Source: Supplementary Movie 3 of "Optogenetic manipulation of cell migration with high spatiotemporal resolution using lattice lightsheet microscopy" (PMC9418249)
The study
The authors add a position-controllable Bessel beam to a lattice lightsheet microscope, so that light-sensitive proteins can be activated in chosen parts of a living cell while the whole cell is imaged in 3D. They work with transfected U2OS cells (human bone osteosarcoma line).

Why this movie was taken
It tests the regular "Bessel fan", in which a 488 nm Bessel beam is switched on at the same position in every plane of the volume scan, crossing the cell body. The cell expresses CRY2olig-mRuby3, a red fluorescent protein fused to a blue-light-sensitive protein designed to oligomerise; oligomers should appear as bright spots. Imaging used a 560 nm lattice lightsheet. Spot colour codes depth (no colour key is printed); the grey line appears to mark the cell edge. The large panel is the XY' projection; the top and left panels are side projections (XZ' and Y'Z'). One volume every 3 s; stack number and time are printed. Stimulation starts at stack 20 (about 1 min); earlier stacks are the unstimulated control. No scale bar is visible.

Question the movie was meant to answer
Does the distribution of CRY2olig-mRuby3 change with this illumination, and if so when, where and at what depth?

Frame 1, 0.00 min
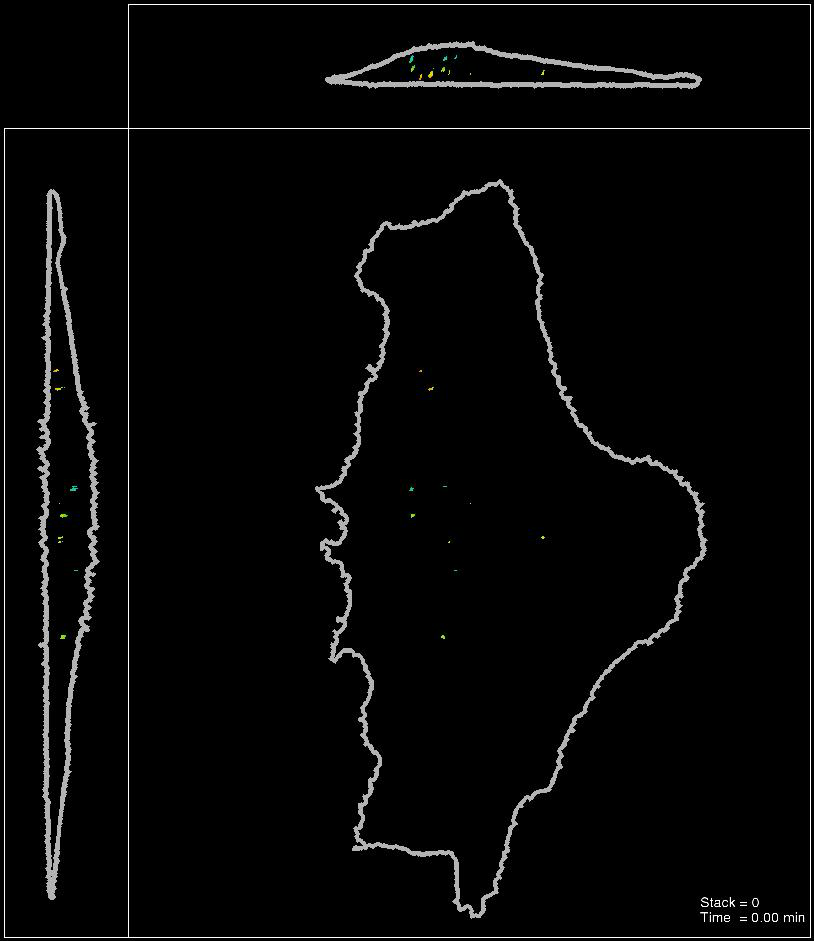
The U2OS cell lies spread on the coverslip, thickest through its middle, where the nucleus sits, and tapering to thin margins. It expresses CRY2olig, an engineered variant of the plant photoreceptor cryptochrome 2, fused to mRuby3. From other work, CRY2 binds flavin (FAD), which absorbs blue light; the protein then changes conformation and exposes surfaces that bind other CRY2 molecules. The olig mutation strengthens this self-association, so dispersed molecules should gather into clusters within seconds to minutes. In the dark, small clusters disperse within about 10 min, but large ones can last an hour (PMC5601944). Light at 560 nm excites mRuby3 but is hardly absorbed by the flavin, so imaging alone should not drive clustering. The experiment asks whether a 488 nm beam crossing the cell body triggers assembly, and whether clusters stay near it or spread as activated molecules diffuse.

Before stimulation, the cell is close to its dark state: only about ten to fifteen small CRY2olig-mRuby3 spots appear, mostly in the thicker body around the nucleus and at several depths, with none in the thin extensions. These few spots may be clusters left from stray light, overexpression aggregates or mRuby3 held in lysosomes. The dark interior does not mean the protein is absent. An intensity recording of this same cell (Supplementary Movie 1) shows dispersed CRY2olig-mRuby3 throughout cytoplasm and nucleus, dimmer only in the nucleoli; this spot display leaves that pool out.

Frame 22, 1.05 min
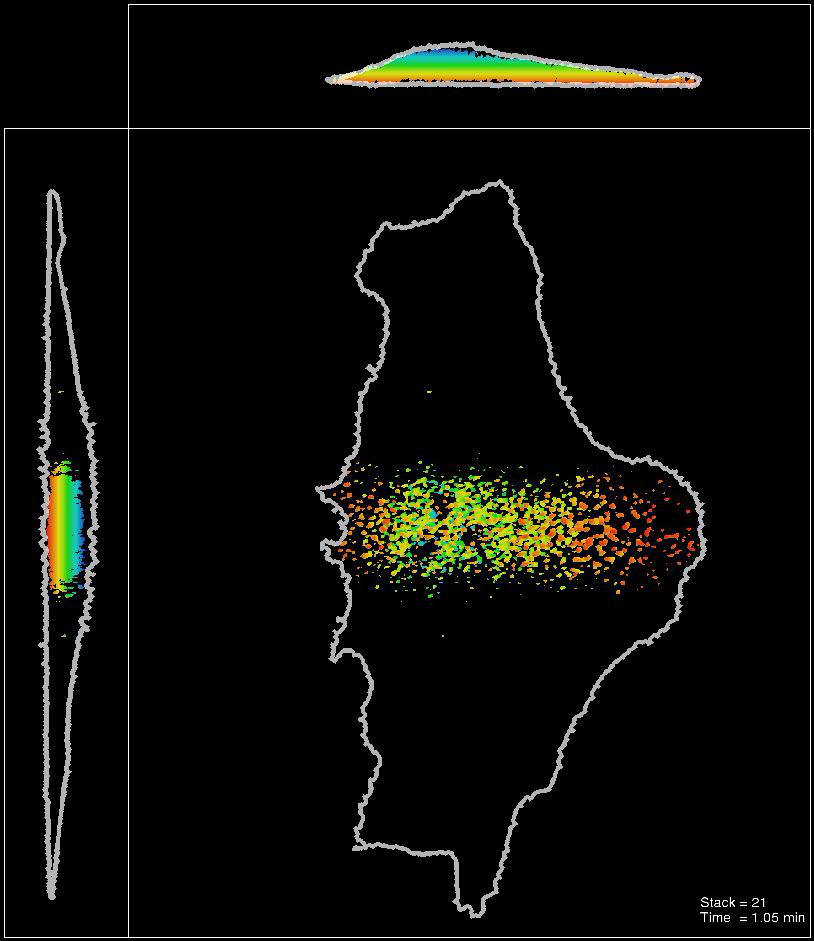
Blue light has triggered a local response: by the second stimulated volume, hundreds of CRY2olig-mRuby3 spots fill a band across the cell body, while the regions on either side stay nearly empty. Until the beam came on, imaging at 560 nm produced no build-up; a few perinuclear spots persisted and others flickered near detection threshold. The first stimulated volume (1.00 min) held only a few dozen tiny spots, mostly over the nucleus and at middle depths. Assembly therefore starts where the cell is thickest and, within 3 s, runs the whole width of the cell.

Activated CRY2olig is probably binding neighbouring molecules throughout the beam path, in nucleus and cytoplasm alike. Spots reach from the coverslip side nearly to the upper surface in the thick body, and lie only low in the thin margins, following the cell's shape. Nucleoli, which hold less of the dispersed protein, carry far fewer spots than the nucleoplasm around them. The band is several times wider than the beam's roughly 2 µm core (Supplementary Movie 11) but about as wide as core plus side lobes, so most of these molecules may have been activated where they now cluster.

Direct excitation of mRuby3 by the 488 nm beam does not explain the band: that fluorescence is weak and would have been as strong in the first stimulated volume as in the second. The jump between them is what a fast, concentration-dependent assembly would give.

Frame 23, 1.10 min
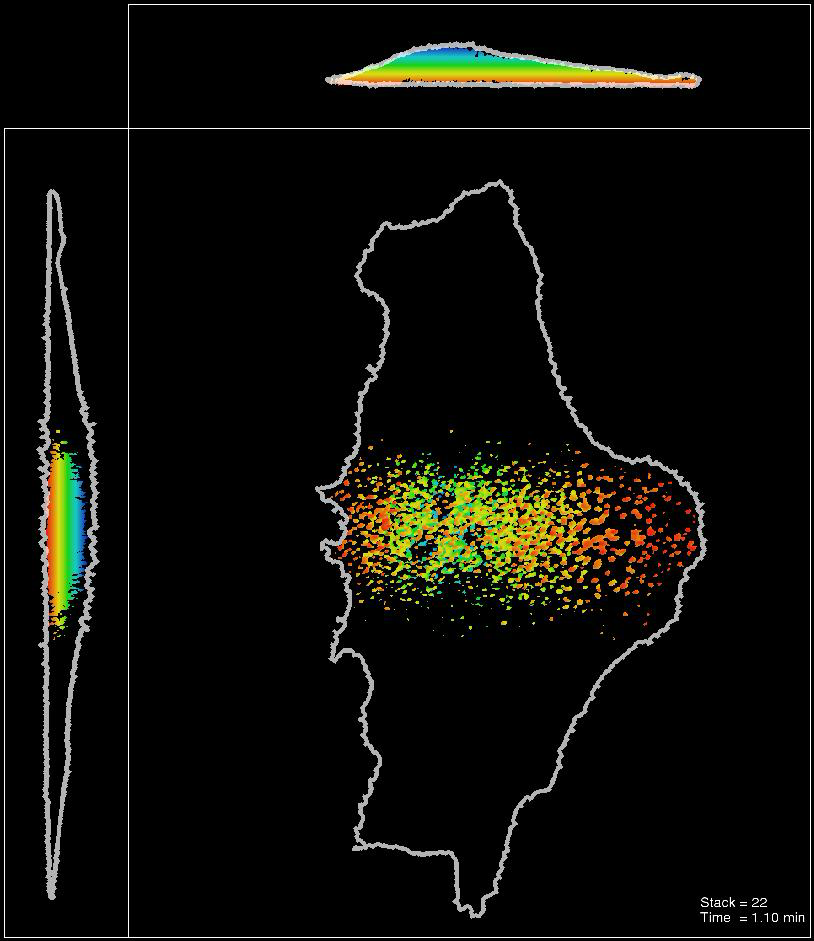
CRY2olig assembly is now spreading beyond the band where it began. Within one 3 s volume, the zone of CRY2olig-mRuby3 spots has widened by roughly a third to a half, advancing on both flanks. The new outer spots are small and sparse, as expected of young clusters just crossing the detection threshold. Spots have also become denser in the thin margin, still low near the coverslip, and reach closer to the upper surface in the thick body.

Direct excitation of mRuby3 by a fixed, constant beam should not widen from one volume to the next, so this growth favours oligomerisation. Activated molecules are probably diffusing out of the beam before binding partners; molecules of this size can cross micrometres of cytoplasm in seconds. Alternatively, the outermost, faint side lobes may be activating flanking molecules more slowly, as dose accumulates.

The far ends of the cell remain almost free of spots, but they already take part. In the intensity recording of this cell (Supplementary Movie 1), dispersed CRY2olig-mRuby3 in both arms has fallen by about a fifth since the beam came on, before any cluster forms there. Clusters in the band are probably acting as a sink: unclustered molecules wander in, are activated or captured, and do not return.

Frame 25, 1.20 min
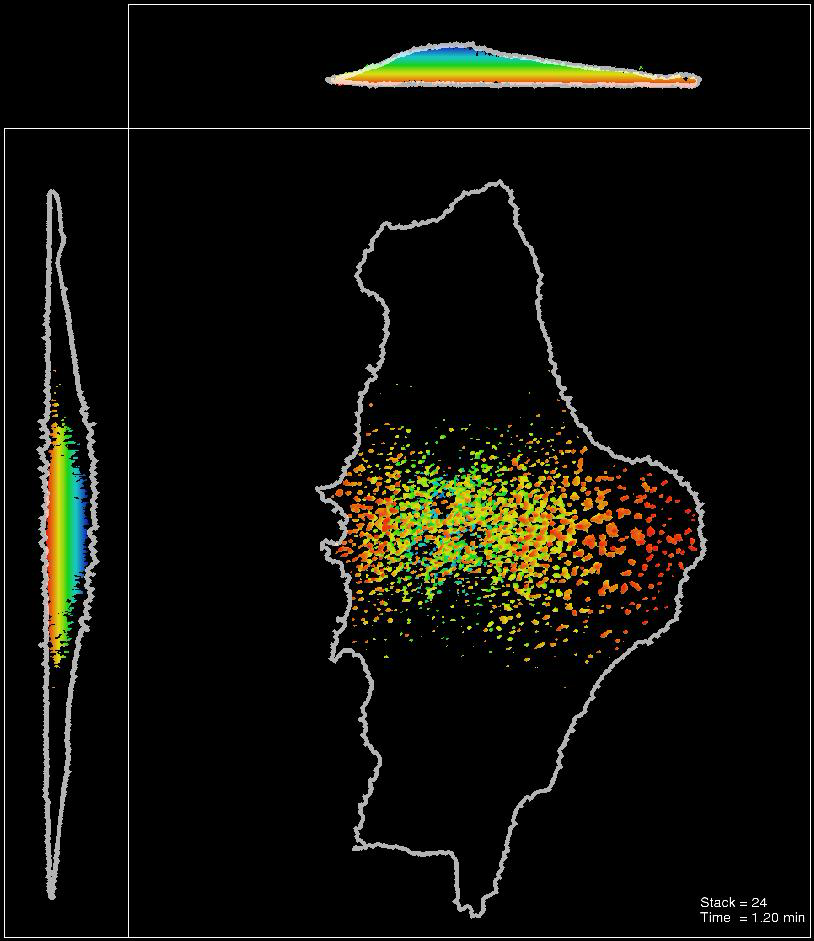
CRY2olig-mRuby3 assembly is both maturing inside the stimulated band and still spreading from it. In the thin margin, where clusters lie in nearly one layer, many are now larger and irregular, with clear gaps between them. Oligomers are probably capturing more molecules or fusing with neighbours. Brighter signal could also enlarge a thresholded spot, but this coarsening, like the spread, is hard to explain by direct mRuby3 excitation.

The zone has widened by roughly another 40% in two volumes, each volume adding almost as much ground as the one before, as expected if activated molecules keep diffusing outward and are captured on the way. Cluster size falls off toward both flanks, so the outermost are probably the youngest; accumulating side-lobe dose could give the same gradient. The most advanced scattered spots lie low, near the coverslip, although the cell there is considerably taller, so its shape alone does not set their depth. Whether assembly truly leads there or is simply easier to detect remains unclear.

Both far ends still lack clusters, yet they keep losing protein: dispersed CRY2olig-mRuby3 there has dropped by about a third since stimulation began (Supplementary Movie 1, same cell). Molecules are probably exchanging in both directions, with activated ones leaving the beam and unclustered ones entering and being trapped.

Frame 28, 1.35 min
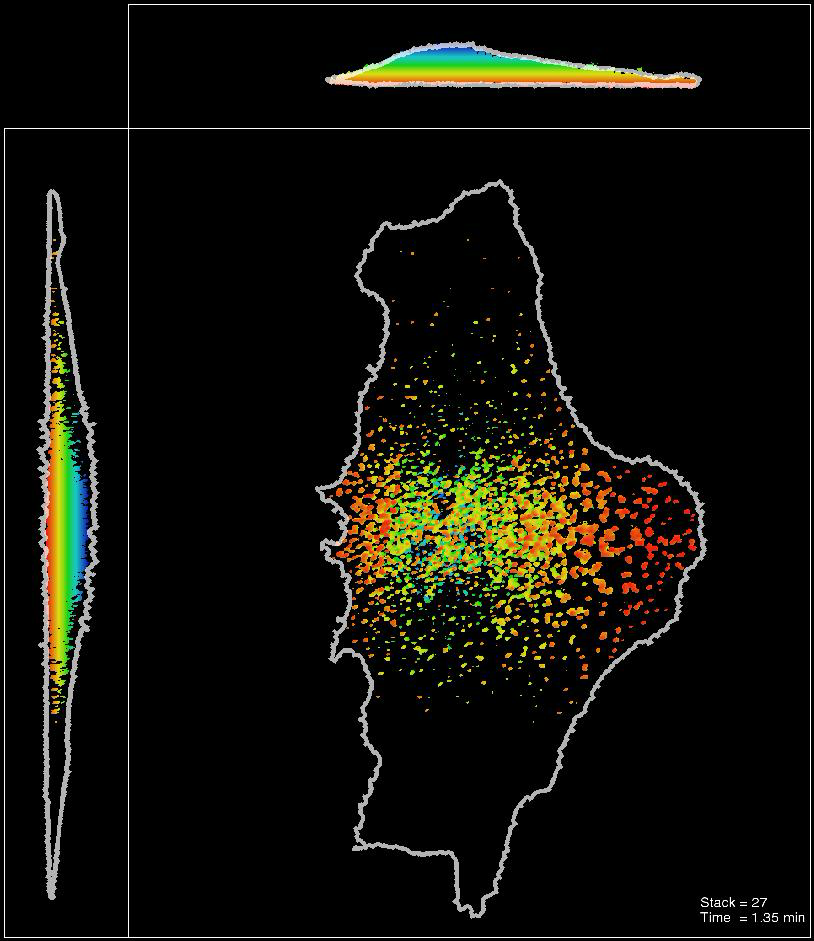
CRY2olig-mRuby3 assembly is now spreading unequally. Small clusters invade one arm of the cell almost to its far end, while the opposite arm gains only a short fringe and stays empty beyond it. The advance into the first arm sped up over three volumes; nine seconds ago the two fronts were about equally far from the beam.

The new clusters appear scattered through the arm, and the larger clusters stay mostly near the beam. This fits dispersed activated molecules diffusing ahead and nucleating wherever they become concentrated enough, rather than formed clusters travelling outward. Simple diffusion does not explain the asymmetry. In the intensity recording of this cell (Supplementary Movie 1), the dispersed pool has fallen by about half in both arms together, so neither arm is cut off from the beam by an organelle barrier. The second arm did start roughly a tenth dimmer. CRY2 clustering is faster at higher concentration in other cells (PMC5482817), so this small difference could delay nucleation there, but arm geometry or uneven stray blue light could too.

In the invaded arm, clusters now also occupy middle depths, so the low leading spots probably marked earlier detection there, not assembly confined to the coverslip side. The stimulated band itself changes little, with only modest further coarsening.

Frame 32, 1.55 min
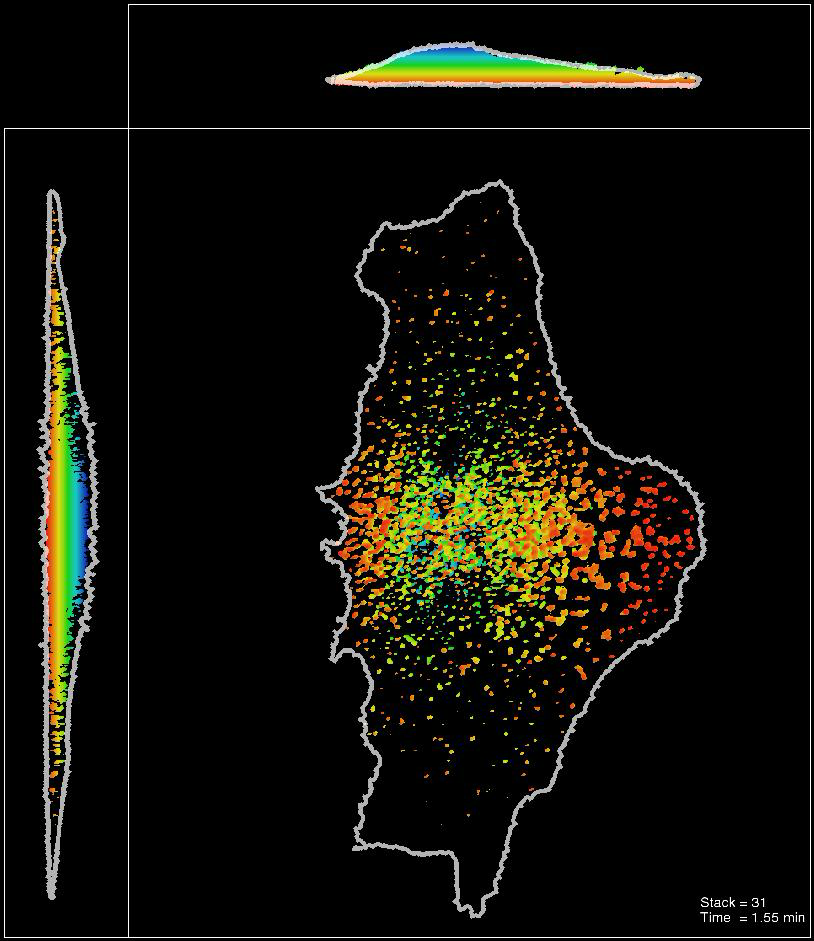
CRY2olig-mRuby3 assembly is now invading the second arm as well, so the empty zone there reflected a delay, not a lasting block. Small clusters appear farther out volume by volume. They reached the distance that those in the first arm had at 1.35 min about 6 s later, and the more distant positions with a lag nearer 12 s. That is too long for scan order within a 3 s volume to explain alone. The dispersed pool kept falling in step in both arms, to about a quarter of its starting level (Supplementary Movie 1, same cell), so slow diffusion or a barrier is unlikely. A slightly lower protein level or less stray blue light remain possible.

The first arm keeps filling behind its leading spots, which are now near the tip. Both arms have a size gradient, as expected if clusters nucleate in place once activated molecules reach a threshold; accumulating stray dose could mimic this.

Near the beam, clusters thicken only modestly and partly coalesce toward the thin margin. Two spot-poor patches persist flanking the beam in the thick body. They match nucleoli, which also held less dispersed protein before stimulation; the nucleoplasm around them is full of clusters. The far tail of the second arm still lacks clusters.

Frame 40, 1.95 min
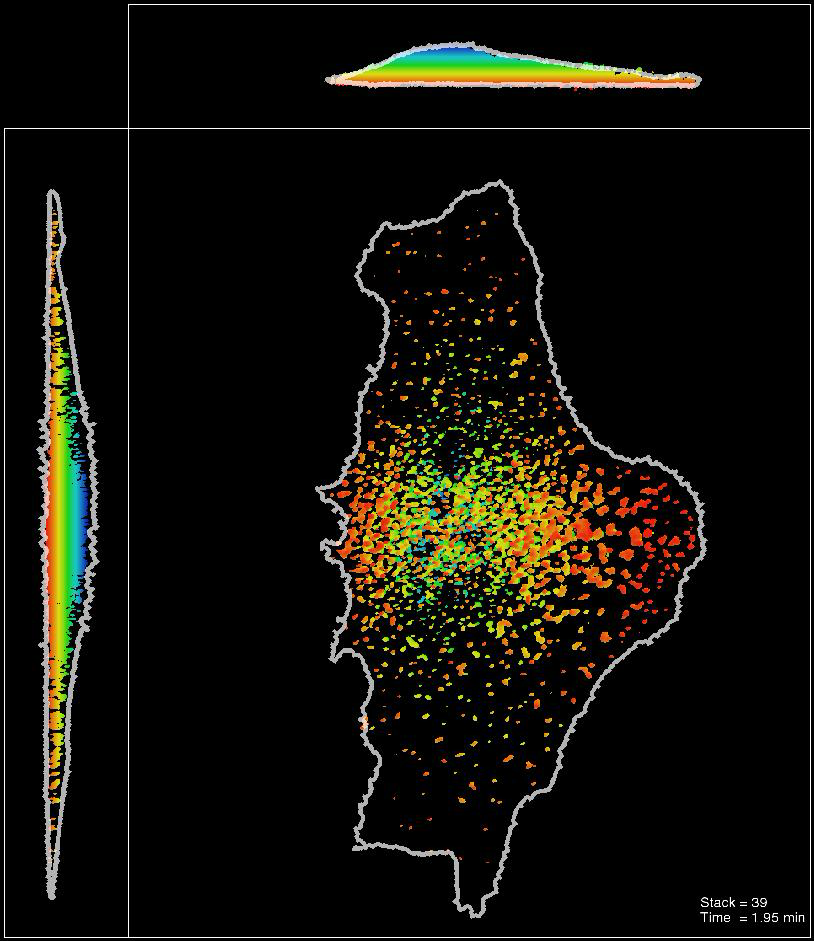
CRY2olig-mRuby3 assembly is shifting from invading new cytoplasm to enlarging clusters where it has already spread. Both fronts gain a little more ground during the first half of this interval and then stall, by about 1.75 min. The second arm now carries scattered clusters almost to the base of its narrow tail, so it has caught up with the first. Many clusters in its middle have grown from specks into distinct bodies. The first arm was already occupied nearly to its tip and mainly shows larger clusters.

Existing clusters are probably capturing the remaining molecules, leaving few to nucleate new clusters nearby. The intensity recording of this cell (Supplementary Movie 1) supports this: dispersed CRY2olig-mRuby3 in both arms is down to roughly a tenth to a sixth of its starting level, and the cytoplasm between clusters is almost dark. Continued stray activation of protein already in the arms could add to the growth.

The stimulated band changes little despite continued light, probably because most local protein is already clustered, although a thresholded display would hide further brightening. The nucleoli remain poor in clusters. Depth distribution barely changes in either arm, so clusters are not visibly sinking or rising.

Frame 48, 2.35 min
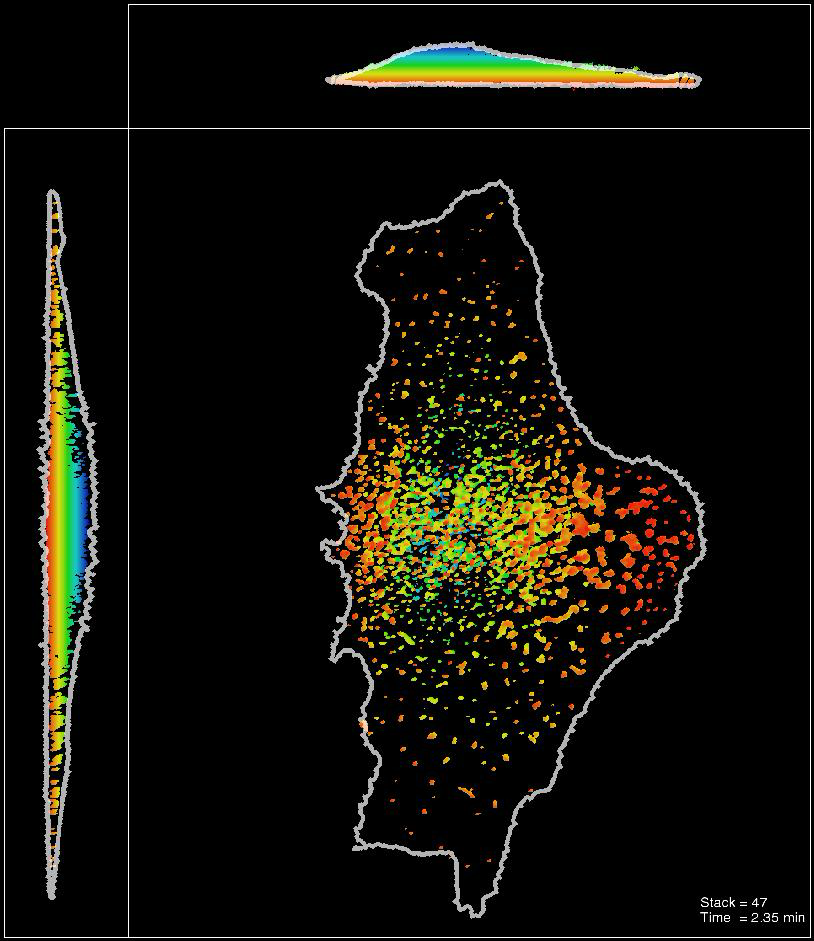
CRY2olig-mRuby3 assembly has largely stopped spreading, and the existing clusters are now reorganising. Over 24 s of continued stimulation, neither arm's front advances by more than a few flickering specks near the tip and the tail base. On the second-arm side of the beam, toward the thin margin, neighbouring clusters join into elongated bodies. The longest appears about midway through the interval and then persists, so it is not threshold flicker. Spot-free gaps also open between the dense band and the margin's clusters.

Clusters that touch are probably sticking together through unoccupied CRY2 binding surfaces. Their chain-like outlines, which do not round up within several volumes, suggest gel-like aggregates rather than fluid droplets, though cytoskeleton or membranes could also align them. Projection can make clusters at different depths look joined, but less so in this thin region.

The near-stationary fronts suggest that few mobile activated molecules still reach the ends. Depth distribution barely changes, and the spot-poor patches remain.

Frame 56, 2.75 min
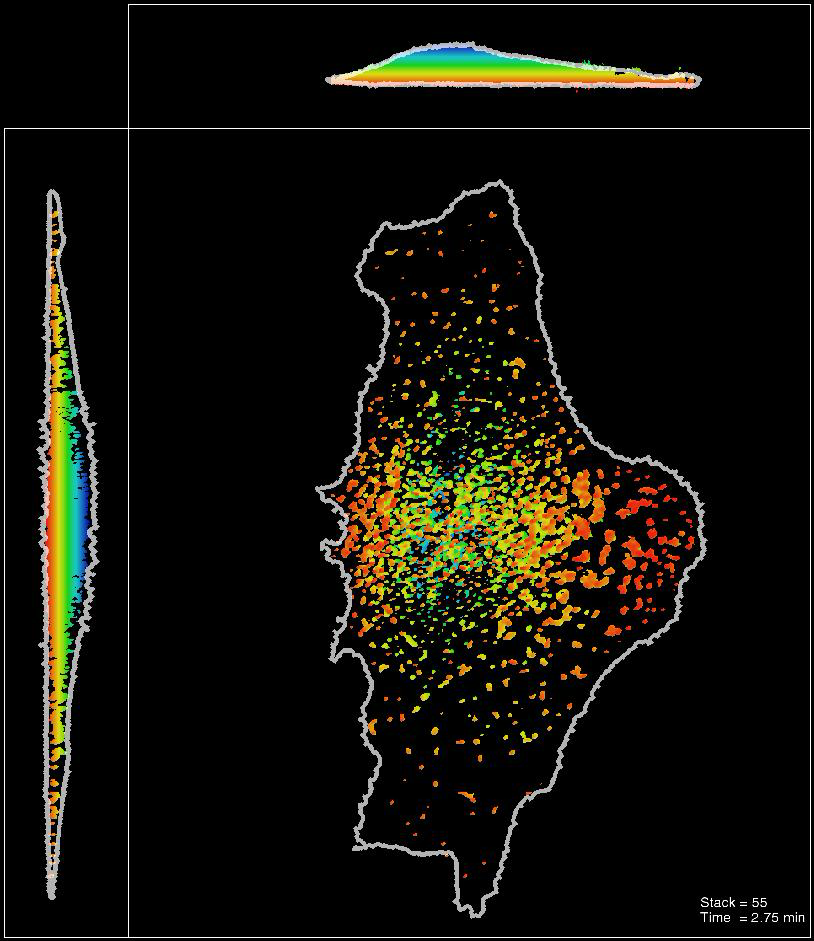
CRY2olig-mRuby3 clusters keep coarsening and rearranging within territory they already occupy, while both fronts stay almost stationary. Toward the thin margin, neighbouring clusters join into thicker, curved bodies, and the spot-free gaps around them widen. This fits clusters touching and sticking while they draw in nearby material, although brightening could also make thresholded clusters appear to join.

These joins are not all permanent. The long chain on the second-arm side of the beam bends, and at about 2.55 min its end touches a larger neighbour. The chain then loses that end piece to the neighbour, leaving a shorter rod. By 2.75 min a piece has rejoined the rod, making a curved body again. The same bending and partner exchange appear in the intensity recording of this cell (Supplementary Movie 1), so they are not just threshold flicker. The middle of the chain stays in one piece throughout and does not round up, which still suggests a solid-like or gel-like aggregate, with weaker contacts toward its ends. Cytoplasmic flow or motor-driven movement of attached membranes could be bending it and pulling pieces off.

In both arms, clusters remain discrete and enlarge only slightly, probably because their lower density makes encounters rarer. The stimulated band and its depth range barely change, suggesting that local recruitment is near saturation, at least as this display shows it.

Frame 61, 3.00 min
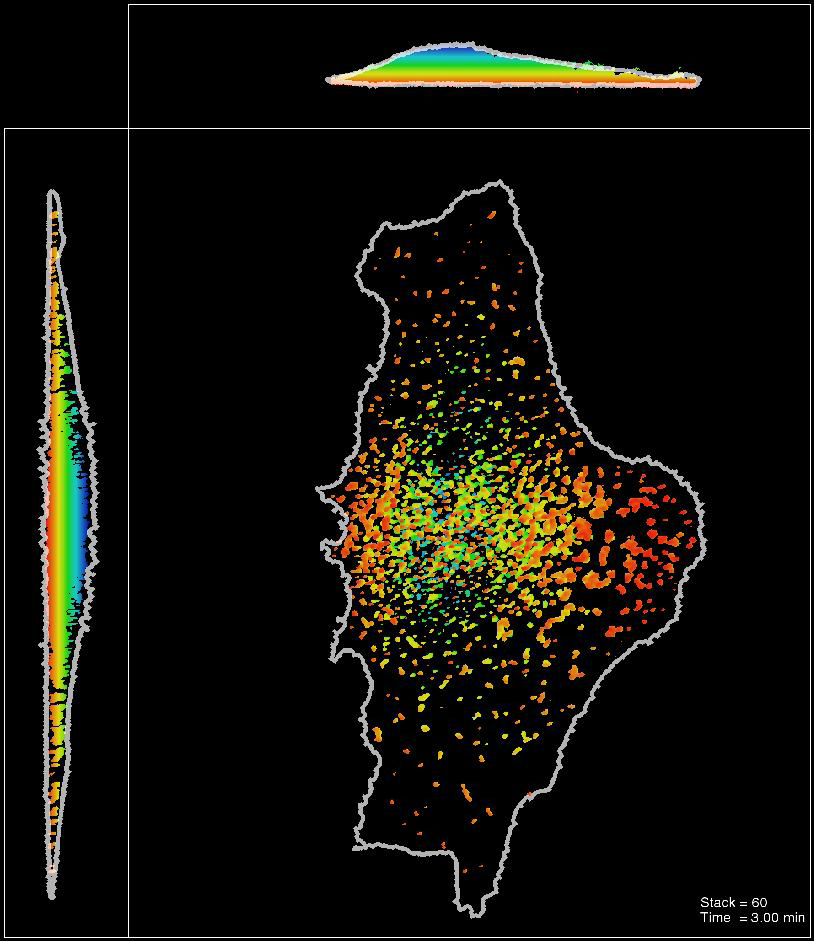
CRY2olig-mRuby3 assembly is close to a plateau after two minutes of stimulation: the zone containing clusters and their depth range barely change. Only a few specks flicker at the first arm's tip and in the second arm's tail. In other cells, small CRY2 aggregates take up to 10 min to dissociate in the dark and large ones persist for an hour (PMC5601944), so reversion is unlikely to balance assembly this early. Depletion is the better explanation: in the intensity recording of this cell (Supplementary Movie 1), dispersed protein in the arms is down to about a tenth of its starting level. Overall brightness there stays steady, so mRuby3 bleaching is not an obvious cause, though thresholding could still hide slow growth.

Clusters still rearrange locally. Many of the large bodies in the thin margin stay recognisable and nearly in place, so they are probably too big to diffuse freely, or are hindered by cytoskeleton and membranes. On the second-arm side of the beam, the curved body swings against a large neighbour, lets go of it, and straightens as its other end joins another cluster, ending as a longer chain. Its middle stays whole throughout, so these aggregates seem to exchange partners through contacts at their ends rather than fuse like droplets. An isolated elongated cluster far down the second arm turns, so smaller assemblies there remain mobile.

